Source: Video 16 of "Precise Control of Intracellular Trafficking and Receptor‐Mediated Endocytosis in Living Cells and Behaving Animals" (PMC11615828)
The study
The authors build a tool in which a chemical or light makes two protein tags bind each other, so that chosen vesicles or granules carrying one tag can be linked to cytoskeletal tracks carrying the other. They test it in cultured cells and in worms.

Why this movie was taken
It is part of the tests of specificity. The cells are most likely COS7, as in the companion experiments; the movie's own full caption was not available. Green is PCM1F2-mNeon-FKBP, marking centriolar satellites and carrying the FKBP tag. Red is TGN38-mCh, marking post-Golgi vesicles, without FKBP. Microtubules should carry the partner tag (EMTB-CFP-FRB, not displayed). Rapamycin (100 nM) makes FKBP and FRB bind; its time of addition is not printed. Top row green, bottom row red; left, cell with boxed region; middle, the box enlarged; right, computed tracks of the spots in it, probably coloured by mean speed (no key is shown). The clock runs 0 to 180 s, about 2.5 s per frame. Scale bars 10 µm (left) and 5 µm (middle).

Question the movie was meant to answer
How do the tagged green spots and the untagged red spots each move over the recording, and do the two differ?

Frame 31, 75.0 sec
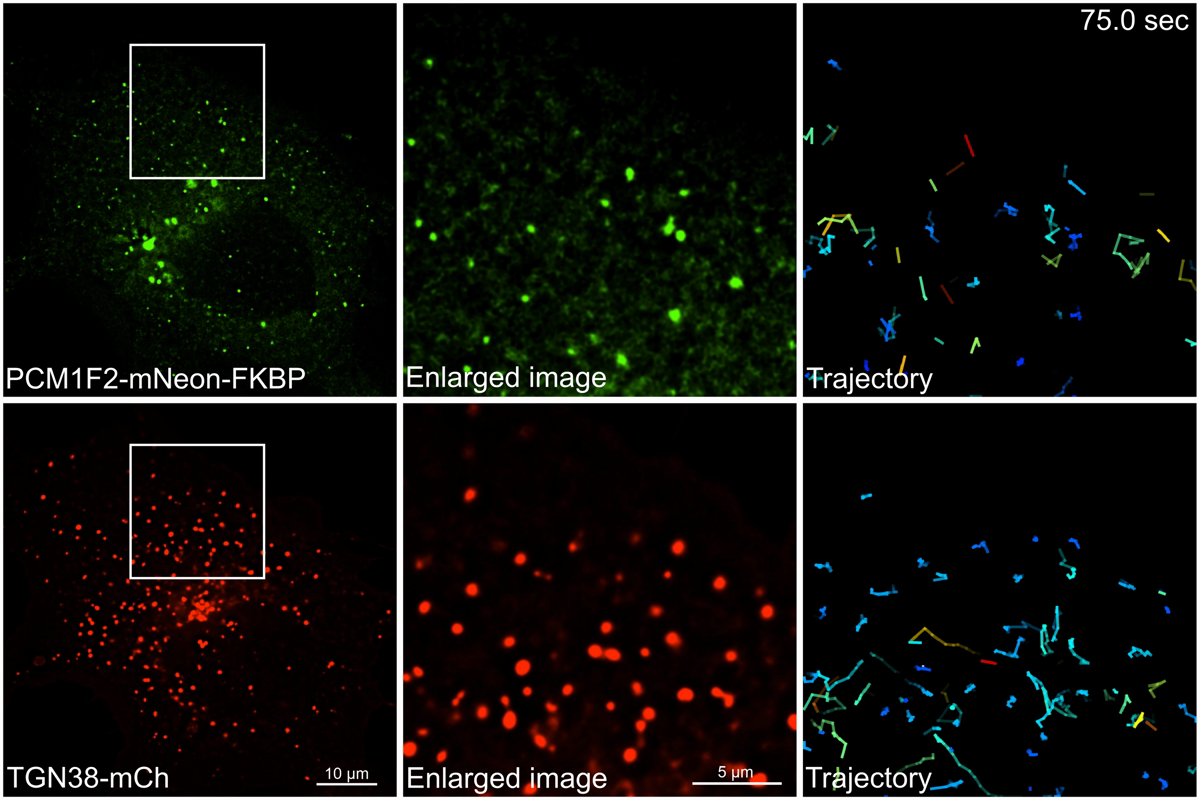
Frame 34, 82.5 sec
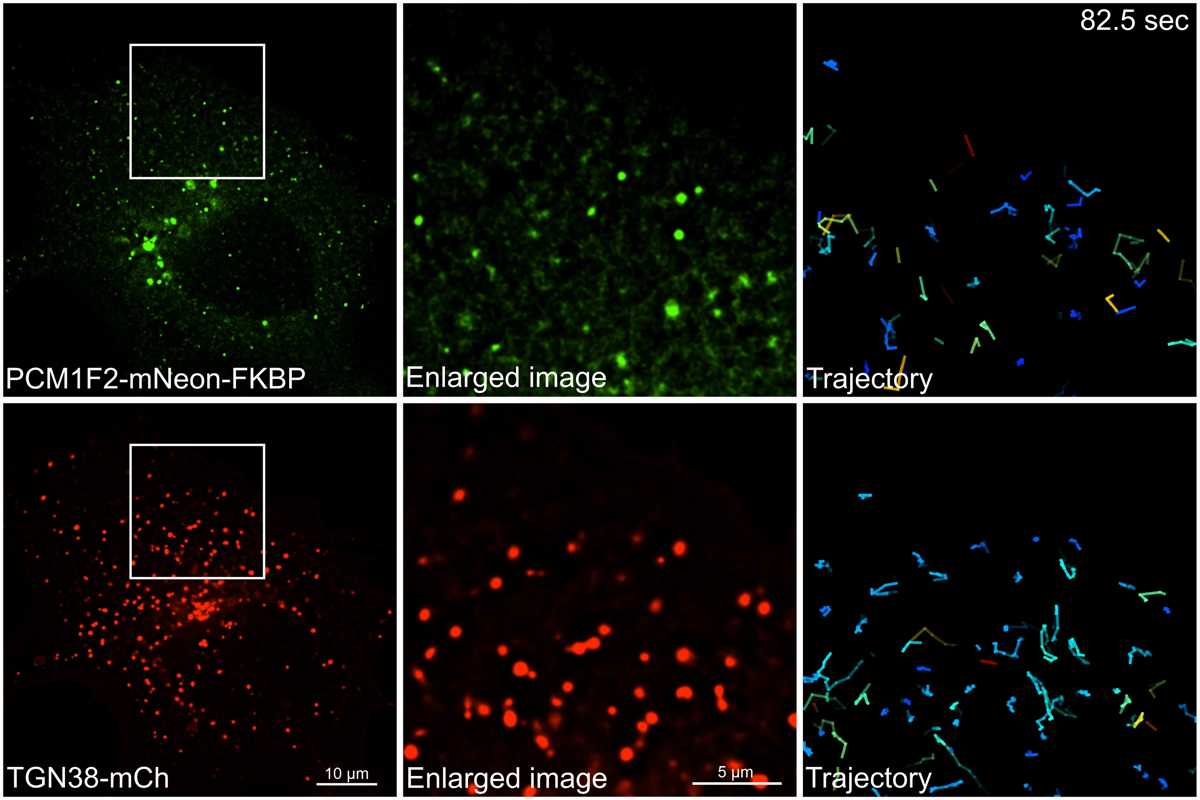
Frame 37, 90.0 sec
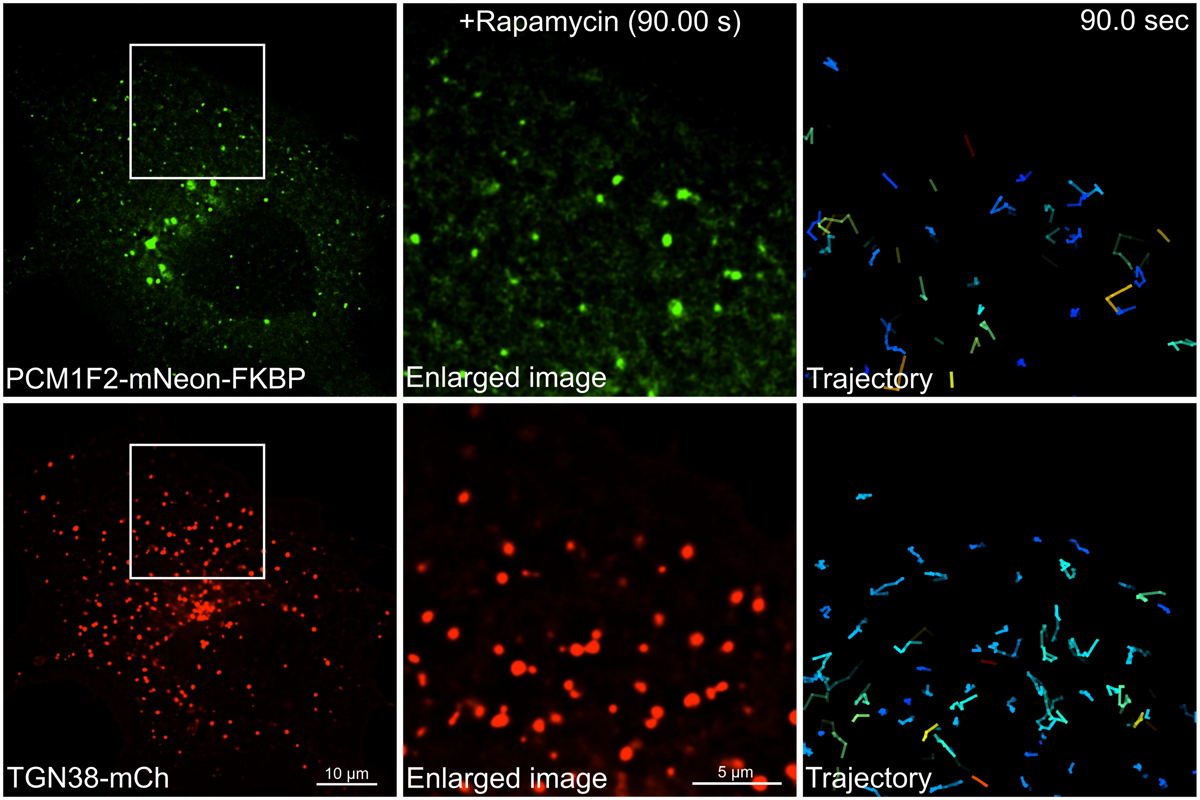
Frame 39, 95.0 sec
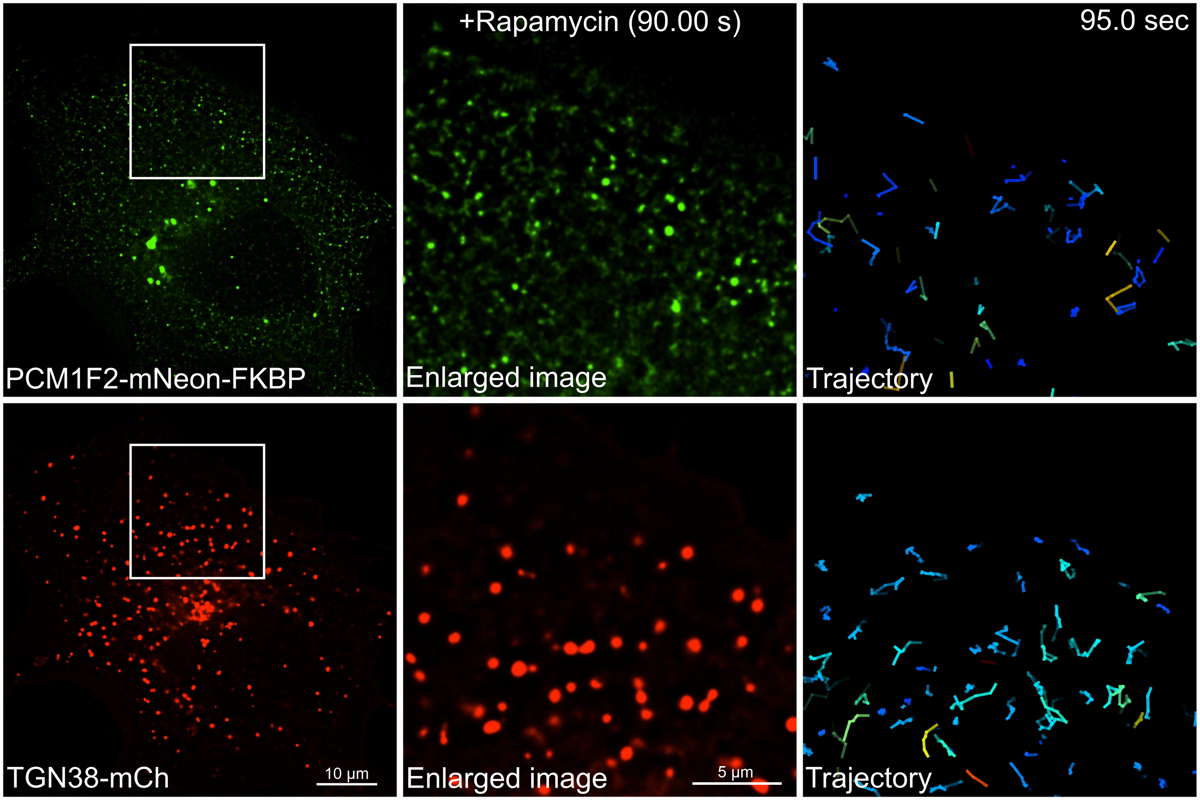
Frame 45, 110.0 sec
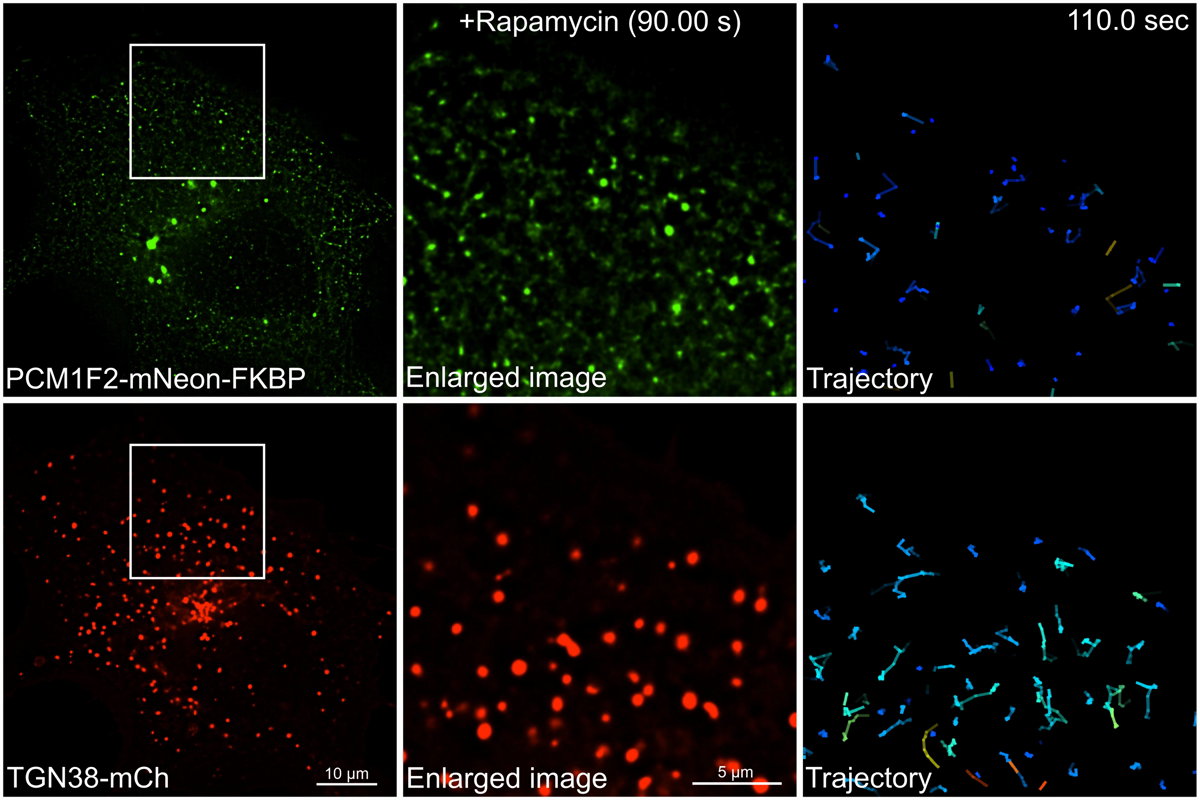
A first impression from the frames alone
The diffuse PCM1F2 pool converts to fixed granules as a fast inward-moving transition, together with satellite arrest. Seen: the haze at the 90 s label becomes fine discrete granules near the cell edge by 92.5 s and deeper by about 97.5-100 s, and the granule pattern then stops reshuffling. Established: rapamycin bridges FKBP and FRB and must first enter the cell. Inference: a mobile pool of small or unassembled PCM1F2 is captured before or alongside the large satellites, and the order may reflect drug entry, cell thickness or local microtubule density. The background mentions only spot motion, so this change in the marker's distribution is an additional response. The onset of about 2.5 s is very fast, so the label may not mark the true time of drug arrival.

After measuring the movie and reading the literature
Drug pins a hazy protein pool, edge first
In 2 of 2 cells with a visible haze of the centriolar-satellite marker PCM1F2, the linking drug turns the shimmering haze into fixed dots, sooner at the cell edge than deeper in, and marker signal shifts from the middle of the cell towards the edge.

Tests that would settle the cause are missing: no drug-free or FRB-free PCM1F2 cell was among the movies opened, microtubules are not displayed, drug entry was not timed, and the images are deconvolved.

PCM1 is the scaffold of centriolar satellites, granules that ride on microtubules. In this cell the tagged fragment PCM1F2 labels bright satellites and a faint shimmering haze. The authors followed only the trackable spots.

The reported change is real. Before the drug the green texture reshuffles between frames (correlation 0.35-0.54); from frame 38 it locks, reaching 0.91 by frame 42. With bright satellites masked, the haze at frame 38 already matches its settled pattern near the edge (0.59) but hardly at 12-17 um (0.17); one frame later the deep zone reads 0.53. All sides change together. Satellites stop in the same frames, so "haze before satellites" cannot be claimed. Red vesicles keep their texture but have a brief rise in correlation at frames 41-43, and the locked pattern slowly drifts later.

It repeats in 1 of 1 other movie with a PCM1F2 haze. In S15 it starts 12-15 s after the 90 s label, with a weaker edge order because the edge already matched better beforehand. The S4 PCM1F2 cell has little haze and only its satellites freeze. Rab5b haze becomes filaments in two cells, and mNeon-FKBP coats microtubules in one. Three of three control cells, with other markers, show no step.

Measurement added that signal moves outward in both haze cells: the outer 3 um gains 20% here and about 29% in S15, while the zone beyond 12 um loses 11-15%. The box alone agrees in direction. My whole-cell mask wrongly treats frame cuts as edges, so these sizes are approximate.

The simplest account is that rapamycin pins mobile PCM1F2 to microtubules, soonest where the cell is thin, and free molecules then diffuse into the binding zone. This is inference. Deconvolution could exaggerate both dots and shift. Pre-existing small multimers fit known PCM1 self-association, but new clustering is not excluded and dot roundness barely changed.

The source paper reports satellite arrest and cytosolic mNeon-FKBP capture as whole-cell averages; Figure S14, the figure of this experiment, plots tracks and speeds. Figure S17, with PCM1F2 stills, was not viewed. Diffusion-limited capture with local depletion is known for PKC-alpha. The finding is mostly expected dimeriser physics, with a practical caution for two cells: the marker may shift before it is fixed.

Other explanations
1. Focus or stage jump (0.05): red texture SD steady (28.3 to 28.8), the pattern settles over 2-3 frames with depth, S15 repeats it 5 frames after its label. Against dismissing it: the brief red rise at frames 41-43.
2. Deconvolution and contrast (0.3 as a large contributor to the granule look and to the outward shift): a frozen specimen deconvolves into crisper dots. It does not itself freeze the pattern. Not tested; raw data needed.
3. New clustering of PCM1 on microtubules (0.2): brighter-spot count rises about fourfold at the edge while faint-spot density is unchanged. Not excluded.
4. Edge order from out-of-focus haze hiding the change in thick parts (0.3 as main cause): the deep zone is readable one frame later (0.17 to 0.53), which argues for some true delay.
5. More free FRB sites per marker at the margin (0.3): not separable without EMTB.
6. Drug flow from one side (0.05): the five sectors with true edge all rise at frame 38 (0.52-0.72 including the contaminated bottom one, from 0.14-0.32).
7. Rapamycin acting on mTOR (0.02): very fast; untagged TGN38 unaffected in 1 of 1 S5 cell.

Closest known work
PMC11615828 (source, passages and figures opened): the nearest paper. Same tool and cell; cytosolic mNeon-FKBP capture on microtubules as whole-cell FRET. Left as new: the same capture for a PCM1F2 haze, edge before interior, and the outward shift, in 2 cells.
PMC5428563 (PKC-alpha, passages opened): nearest for the physics. Diffusion-driven translocation, slower for larger oligomers, and it cites an earlier report of a transient depletion zone next to the capturing membrane. Same: the capture site drains nearby cytosol. Differs: membrane, calcium, other protein.
PMC5219025 (satellite review, passages opened): PCM1 self-oligomerises and truncated forms aggregate; no drug capture in the passages read.
Search abstracts only, not opened: PMC6627235, PMC5908195, PMC3641059, PMC13692045. Seven searches returned no paper on edge-first capture of PCM1 or on this shift; they cover titles and abstracts of open papers only.

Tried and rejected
One-sided drug flow and a global display or focus change do not fit. Large total-intensity change rejected (about -2 to -4% in the cell mask; -0.6% over the panel). A travelling front with a speed is not claimed: the difference is one to two frames. Whether haze precedes satellite arrest is not separable. S3 distance-binned FRET gave no usable edge gradient (mask failed on a cut cell; outermost band even reads lowest after drug), so only the visible late patch is used. S19 Rab5b: onset ill-defined, edge order not clear; mean rose at 0-12 um (+6, +10, +14, +9%) and fell 3-5% deeper, but its mask touches three frame edges and total rose about 4%, so it is not counted. S5 TGN38-FKBP with DMSO: correlation drifts 0.57 to 0.64 without a step. First roundness script crashed and was redone. The 90 s label is nominal: freezing starts at 92.5 s here, about 95-100 s in S4 panels and 102.5-105 s in S15. Spot-check of red band means used one frame before and one after.

